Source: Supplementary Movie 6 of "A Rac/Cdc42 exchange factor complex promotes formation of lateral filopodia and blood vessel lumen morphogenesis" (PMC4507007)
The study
The authors grow human umbilical vein endothelial cells (HUVEC) on a confluent layer of human dermal fibroblasts, where the endothelial cells form tubules, and use knockdowns to test what Rho-family GTPases and their activators (GEFs) do in this process. DOCK4 is a GEF for the GTPase Rac1.

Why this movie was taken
It shows HUVEC depleted of DOCK4 with a lentiviral shRNA (shRNA1), filmed from 5 days after seeding onto the fibroblasts. It is paired with a control movie of HUVEC carrying an empty EGFP lentivirus, which is not shown here. Green is EGFP from the lentivirus, which fills the endothelial cells; it marks the cells and is not an activity reporter. The fibroblasts carry no label stated in the paper. Single panel, time-lapse on an inverted microscope, one frame per hour; the printed clock (read as h:min:s) runs from 0 to 36 h. No scale bar is given.

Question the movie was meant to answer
How do endothelial cells and tubules with DOCK4 depleted behave over 36 h, in shape, protrusions, and any connections between them?

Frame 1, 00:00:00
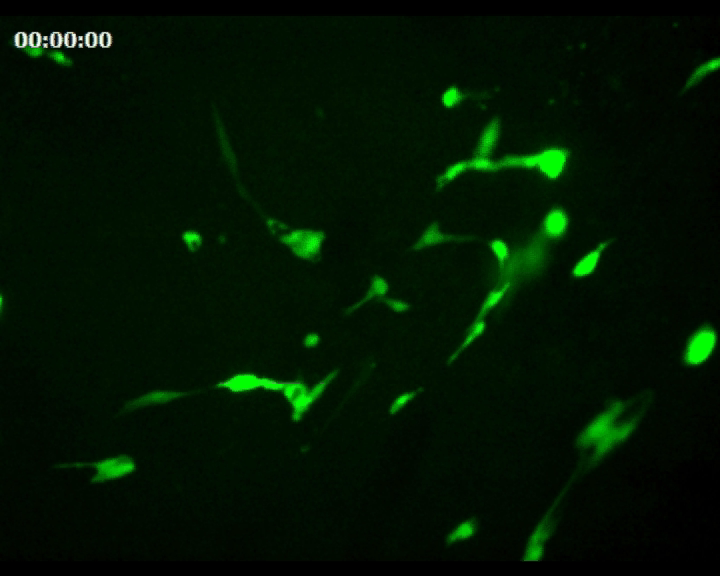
Endothelial cells seeded on a fibroblast layer normally migrate, elongate and adhere end to end into cords. The fibroblasts, invisible here, supply matrix and growth factors. Over days the cords lengthen, send out sprouts and join neighbours into a branched network, and many acquire lumens. Each sprout needs actin-driven protrusion: Rac1 promotes Arp2/3-branched actin in lamellipodia, while filopodia probe the matrix and other cells before junctions form. DOCK4 loads Rac1 with GTP, so its depletion tests whether this route to Rac1 is needed for protrusion, branching and connection. EGFP fills the cells and reports their shape, not Rac1 activity.

Five days after seeding, the depleted cells form short, separate pieces rather than a network. A few chains of probably two to four cells are present, one with a stubby side projection that could be a branch or a separate cell lying against it, alongside many single cells that are rounded, spindle-shaped or drawn into one long thin process. Some processes end close to a neighbour, but whether membranes touch cannot be resolved. The rounded cells could be poorly spread, dividing or dying, and one frame cannot tell these apart. The gaps alone cannot be blamed on DOCK4 loss, because the paired control field also starts as separate chains and single cells, and seeding density or unlabelled endothelial cells could contribute. The coming hours will show whether these processes extend, hold or retract.

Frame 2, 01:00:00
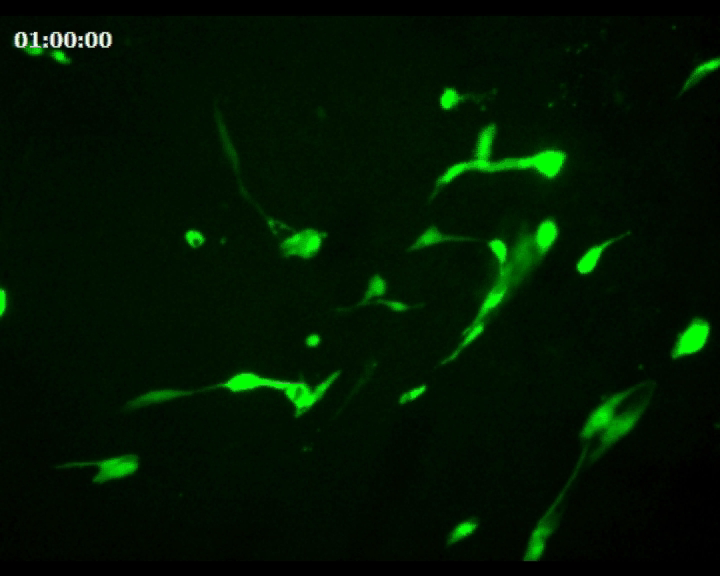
DOCK4-depleted cells can still push out and withdraw processes within an hour, so the depletion has not frozen their protrusive machinery. The isolated teardrop cell lengthens its single thin process while its body stays almost in place, and the oval cell near the field's edge develops a pointed end. Between the chains, a small cell gains a slender process, whereas a nearby spindle cell loses its own and shifts slightly. Residual DOCK4, other Rac1 GEFs, or Cdc42- and formin-driven actin could support such thin extensions; EGFP cannot distinguish these.

The rounded cell above the out-of-focus group becomes oval and moves toward it, which makes death less likely for that cell and fits respreading or migration. The short chains keep their layout, with only small changes at their ends. A process now seems to reach the cell at the top of one chain, but sharper focus may explain that, so no new junction is established.

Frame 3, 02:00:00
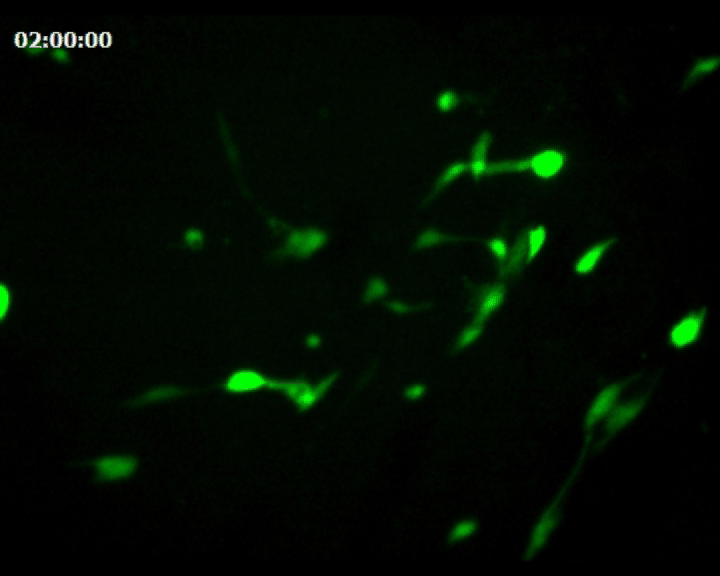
The depleted cells keep remodelling their ends without gaining network. The teardrop cell draws back part of the process it extended an hour ago, leaving a shorter, thicker taper, so that extension was not stabilised. The oval cell near the field's edge loses its blunt point on one side and forms a new one on the opposite side, so it can still switch the direction of protrusion. Such reversals probably reflect actomyosin pulling back a poorly anchored end while actin assembly starts elsewhere, but EGFP shows only the outcome.

At the top of the neighbouring chain, the oval cell becomes an angular wedge lying along the group, supporting respreading. A cell lower in that chain broadens and shows a faint ragged fringe, possibly lamellipodial. The two cells whose tips met now have separate tips, so any contact there was weak or merely overlap. Fainter, softer imaging makes the apparent loss of other thin processes unreliable. No new connection is evident, and the chains keep their layout.

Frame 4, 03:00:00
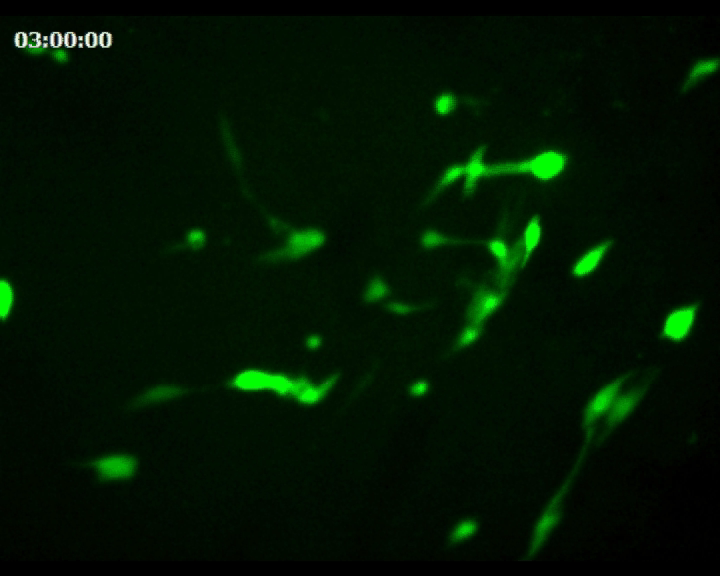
The depleted cells are redistributing within existing groups rather than extending the network. In the left-hand chain, the brightest cell changes from an oval body with a thin process into a thick band reaching its neighbour. Its cytoplasm has probably flowed into the process, as when actomyosin pulls the cell body forward along an anchored extension. This thickens an existing link without adding one, and EGFP cannot show whether junctions join the two cells.

In the upper chain, the side projection now reaches across both sides, shorter above and longer below. That favours a separate cell sliding across the chain over a branch. The wedge-shaped cell of the neighbouring chain narrows into a two-pointed spindle and shifts slightly along the group, while the ragged-edged cell below stays broad.

Faint processes above that chain point toward the upper chain without clearly reaching it; brighter imaging may simply have revealed them.

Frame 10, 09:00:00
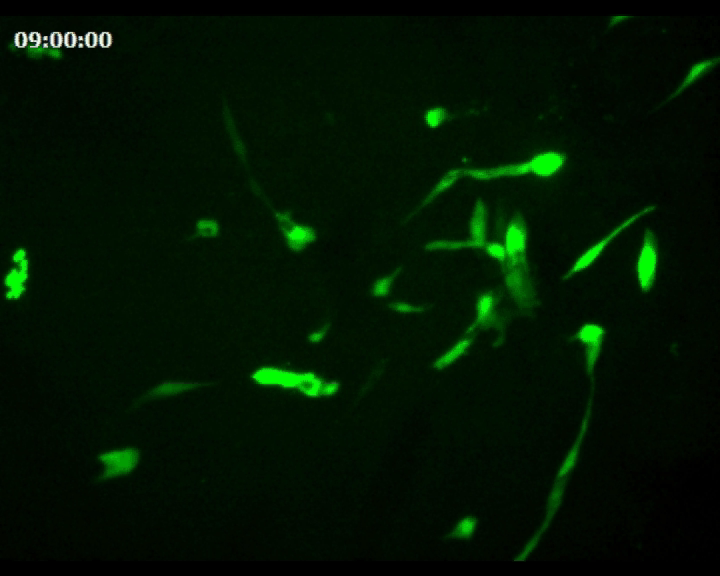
Over these six hours the depleted cells move, elongate and rearrange, but the groups lose contacts about as readily as they gain them. The cell lying across the upper chain has slid off by 7 h and now rests against a process in the neighbouring group, confirming that it was a separate cell. That group has partly split: ragged sheets, probably lamellipodial, spread from its upper cell or from a deeper, out-of-focus cell beneath it, while the lower cells pull away. The small round cell nearby has probably joined their far end, since it disappears from its place as the chain tip reaches toward it. In the left-hand chain, the thread to the faint end cell breaks by 7 h and the gap widens.

The right-hand cord's broad, two-lobed head contracts within an hour, between 3 and 4 h, into a compact bright body, probably by actomyosin; it then moves up as the cord behind it stretches long and thin. The isolated spindle cell to the right steadily lengthens one process, and the bright cell beside it migrates and narrows. Thus sustained extension and motility remain possible without full DOCK4, probably through residual protein or other GEFs.

At the left edge, a smooth cell breaks into bright lobes within about two hours, suggesting apoptotic blebbing, so cell loss may also limit the network.

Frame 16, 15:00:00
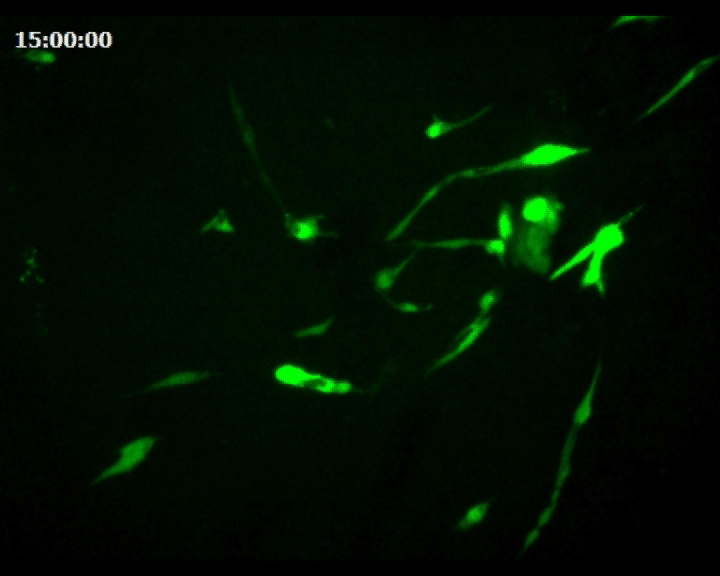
DOCK4-depleted cells can still migrate into contact and gather, but here one group gains a member as a cord loses one. The bright head cell of the long cord on the right detaches by 12 h and moves up as a rounded body with a short tail. The bright spindle cell becomes blocky and meets the neighbouring long-processed cell by about 13 h; the detached cell joins an hour later, making a compact Y-shaped group. EGFP cannot show whether they share VE-cadherin junctions or merely overlap. The cord left behind stays thin and beaded.

In the central group, thin processes from two cells grow toward each other and meet by about 13 h, staying together at 15 h. A fine strand also ties the chain's bright head to the spindle cells below at 11 h, but cannot be followed by 14 h, so some contacts stretch to a thread and break. The upper chain extends at both ends, and its far tip now nearly meets the joined processes, making a possible three-way link. The round cell above it also grows a thin process from about 13 h, so elongation clearly persists.

The blebbing cell at the left edge has shrunk to scattered fragments, strengthening the case for apoptosis. Contacts form, but whether they last varies from link to link.

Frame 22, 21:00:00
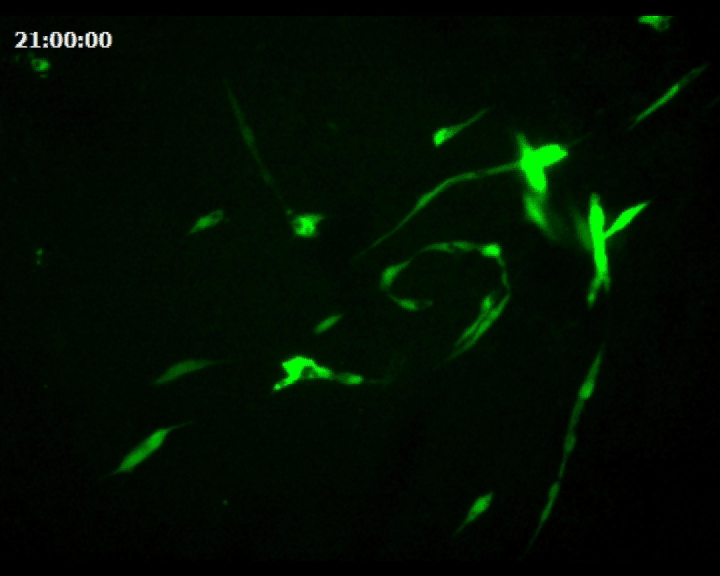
The depleted cells have now assembled their longest arc so far, so loss of DOCK4 does not block every connection. The two central processes, already in contact, thicken into one continuous band. The last link takes several attempts: a hair-thin strand hangs from that band's bright head toward the spindle pair at 16–17 h and is lost at 19–20 h, while the pair sends a thin process upward. At 21 h the two are joined by a fine beaded bridge. Residual Rac1 or Cdc42 activity probably drives this extension, though EGFP cannot show a junction or lumen. The upper chain's tip grows past this site without joining, so the three-way link I suggested did not form. Another trial contact appears at 19 h, when the beaded cord's thin tip reaches the upright cell of the Y-shaped group; it is gone an hour later.

Contacts elsewhere are changing partners. The broad-sheeted cell elongates to the upper chain's head by 18 h and stays there, while its oval neighbour leaves the central chain to follow. An out-of-focus cell stretches from this cluster to the upright cell at 19 h and has reached its side by 21 h. One arm of the Y-shaped group separates at 19–20 h and touches again at 21 h, suggesting weak adhesion or mere overlap.

The left chain's bright cell rounds by 17–19 h, then spreads with new projections; division is possible, but no daughters are resolved.

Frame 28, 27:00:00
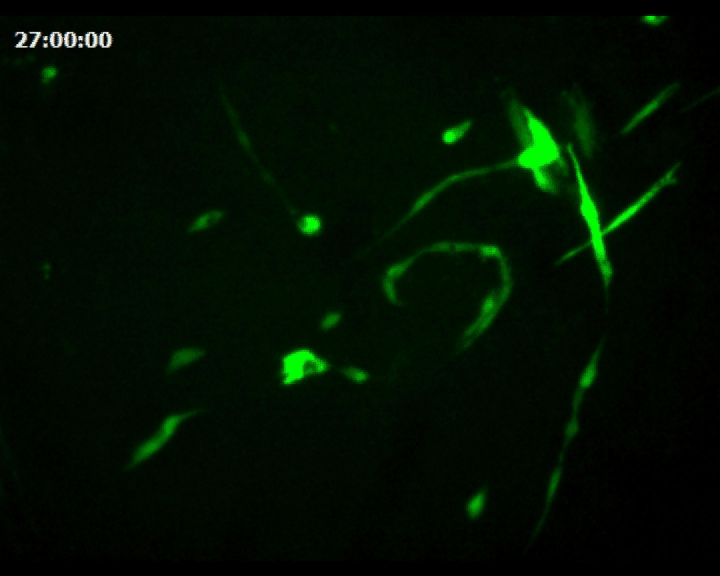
The DOCK4-depleted cells now show a split: the connected arc consolidates while many isolated cells pull in. The fine beaded bridge becomes a thicker, continuous band, so that contact has lasted six hours, probably as cytoplasm or a cell body moved into it. The arc's opposite tail shortens, so it still gains no net reach.

The Y-shaped group becomes an X from 22 h, as its side arm extends past both sides of the upright cell. This makes my "compact Y" with an adhering arm doubtful, since crossing or overlap fits better. The upright cell lengthens toward the upper chain's head without clearly joining it, and its lower end tapers toward the beaded cord, still leaving a gap at 27 h. An out-of-focus neighbour moves away.

Elsewhere, several single cells lose their thin processes, and the left chain's link is almost gone. Extensions form but many are not kept; whether that exceeds normal turnover cannot be read from this field, and EGFP does not report Rac1. The cell at the lower end of the long faint strand, compact since about 11 h, loses its last short processes and is smoothly round from 24 to 27 h, long for ordinary mitosis, so stalled division, detachment or death is possible.

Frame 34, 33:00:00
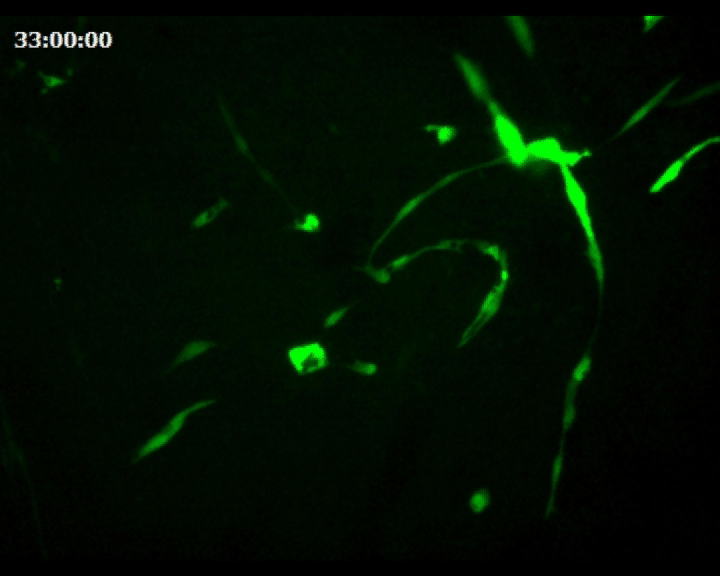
The DOCK4-depleted cells now assemble their largest structure of the movie. The upper chain's head cluster, previously overlapping cells, opens into a line of elongated cells and sends a thick arm toward the upright cell. They meet at about 29–31 h and remain in apparent contact. Below, the upright cell and the beaded cord are joined by a continuous thin process at 28 h, which holds through 31 h but thins sharply by 32–33 h. The upper chain's tail bends to meet the central arc by 32–33 h, a join it missed earlier. Residual DOCK4 or other routes to Rac1 and Cdc42 probably support these links; junctions and a continuous lumen remain undemonstrated.

The X's side arm slides off the upright cell by about 30 h and migrates away, supporting overlap or weak adhesion.

Isolated cells fare differently. Several remain compact, and the small cell below the left part of the beaded cord rounds up from about 31 h. The long-rounded cell stays compact until it shows a short taper at 33 h, which fits renewed spreading; no daughters are resolved, weakening ordinary division. The left chain's bright cell surrounds a dark gap that has persisted at this site for many hours, perhaps a vacuole or curled cell edge. Linked cells may gain mechanical support, but the reverse causality is equally possible.

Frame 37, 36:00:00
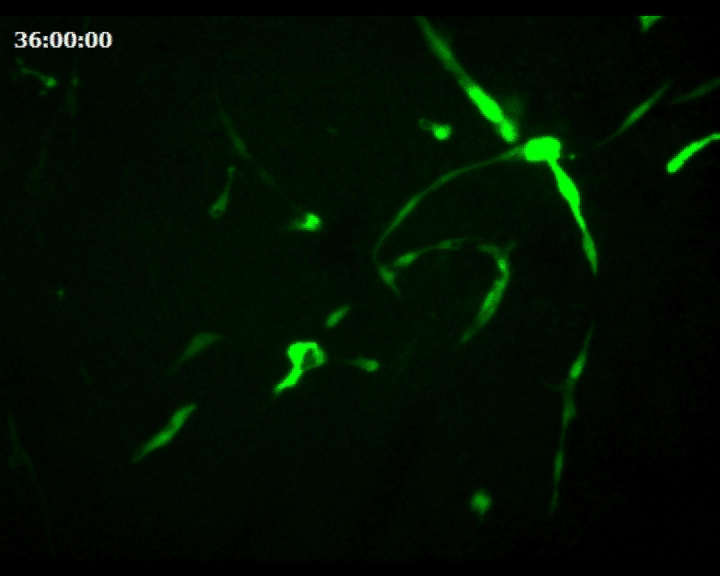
The largest DOCK4-depleted assembly comes apart at two of its links, so reaching a neighbour did not secure a lasting network. The thin process between the upright cell and the beaded cord, already faint at 33 h, shows a small break at 34 h; both ends then draw apart and the gap is wide at 35–36 h despite brighter imaging. Above, the junction cell withdraws its side spike and compacts into a block, while the elongated cells move up and away, opening a gap by 36 h. Actomyosin tension probably exceeded weak adhesion, although the compaction could also be early mitotic rounding.

Other contacts hold: the upright cell stays attached to the compact cell, and the upper chain's tail still meets the central arc, which grows a small spur. The beaded cord also puts out a slender side process from 34 h, longer by 36 h, so lateral protrusion is not abolished. The left chain's bright cell extends a thick arm by 35 h, an isolated cell to its upper left grows a slender process, and the long-rounded cell tapers to one side as if respreading.

Across 36 h, depleted cells moved, protruded and connected, but many links failed. Links also break in the paired control, so failure alone does not identify a DOCK4 defect; the control's fan-shaped protrusions and branched cells are the clearer contrast.

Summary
Endothelial cells on fibroblasts build tubules by extending actin-driven protrusions, migrating, adhering end to end and stabilising those contacts. DOCK4 normally activates Rac1, which promotes branched actin; EGFP here shows only cell shape. At 0 h the depleted cells formed short chains among many single cells. Within 1–2 h, processes extended and retracted. By 9 h cells had slid between groups, while a cell at the left edge blebbed and later fragmented, probably by apoptosis. By 15 h one cell had left the right-hand cord and joined another group, the upper chain had lengthened, and two central processes had met. After fine strands formed and broke, the central cells linked into an arc at 21 h, and its beaded bridge thickened by 27 h. An upright cell was joined to the cord from 28 h, and by 33 h the upper chain met both the arc and the upright cell. The cord link thinned from 32 h and broke at about 34 h, another gap opened above by 36 h, and the arc contacts held. Residual DOCK4 or other GTPase activators probably supported the remaining motility.

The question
Depleted cells still migrate, elongate and send out thin processes, mostly from their ends, and they do connect: the central arc's bridge lasts from 21 to 36 h, whereas the upright cell touches the cord briefly at 19 h, then from 28 to about 33 h. Some broaden, but clear broad protrusions are rare, and a slender side process on the cord appears only from 34 h. In the paired control movie, cells also make and lose contacts, including a loop that closes at about 23 h and reopens by 28 h, so breaking links are not specific to depletion. What stands out in the control is fan-shaped protrusion, three-armed cells and side branches. The authors' caption for the control says DOCK4 is required for lateral protrusions but dispensable for anastomosis, which agrees with these two fields. Fibroblasts lacking Rac likewise lose lamellipodia yet still spread and form filopodia (PMC3817791). One field per condition cannot establish the size of the difference, and junctions, lumens and Rac1 activity are not reported here.

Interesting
Some cells cross and then separate: one slides off the upper chain by 7 h, another leaves the X by about 30 h. They may adhere weakly or lie at different depths. In kidney epithelial cells, losing Dock4 lowers adherens-junction proteins (PMC11130225), but whether that applies here is a guess. I am confident of the separation but not of its cause. Confocal imaging with tagged VE-cadherin, in control, depleted and shRNA-resistant DOCK4-rescued cells, would test this.

A dark gap persists beside or within the left chain's bright cell from about 5 h to 36 h. This could be a vacuole, an early lumen or a cell curled around a fibroblast. The gap is clear, its identity very uncertain; the authors' caption for 14-day depleted tubules describes them as lacking lumens, which makes a lumen less likely. Membrane and apical markers, podocalyxin for example, with z-stacks would distinguish these.

The upper chain and central arc lengthen along curved paths, while some isolated cells stay compact. Fibroblasts or their matrix may guide and support cells locally, or better-spread cells may simply find partners. The curvature is clear, guidance a guess. Labelled fibroblasts and fibronectin, or patterned matrix, would test it.

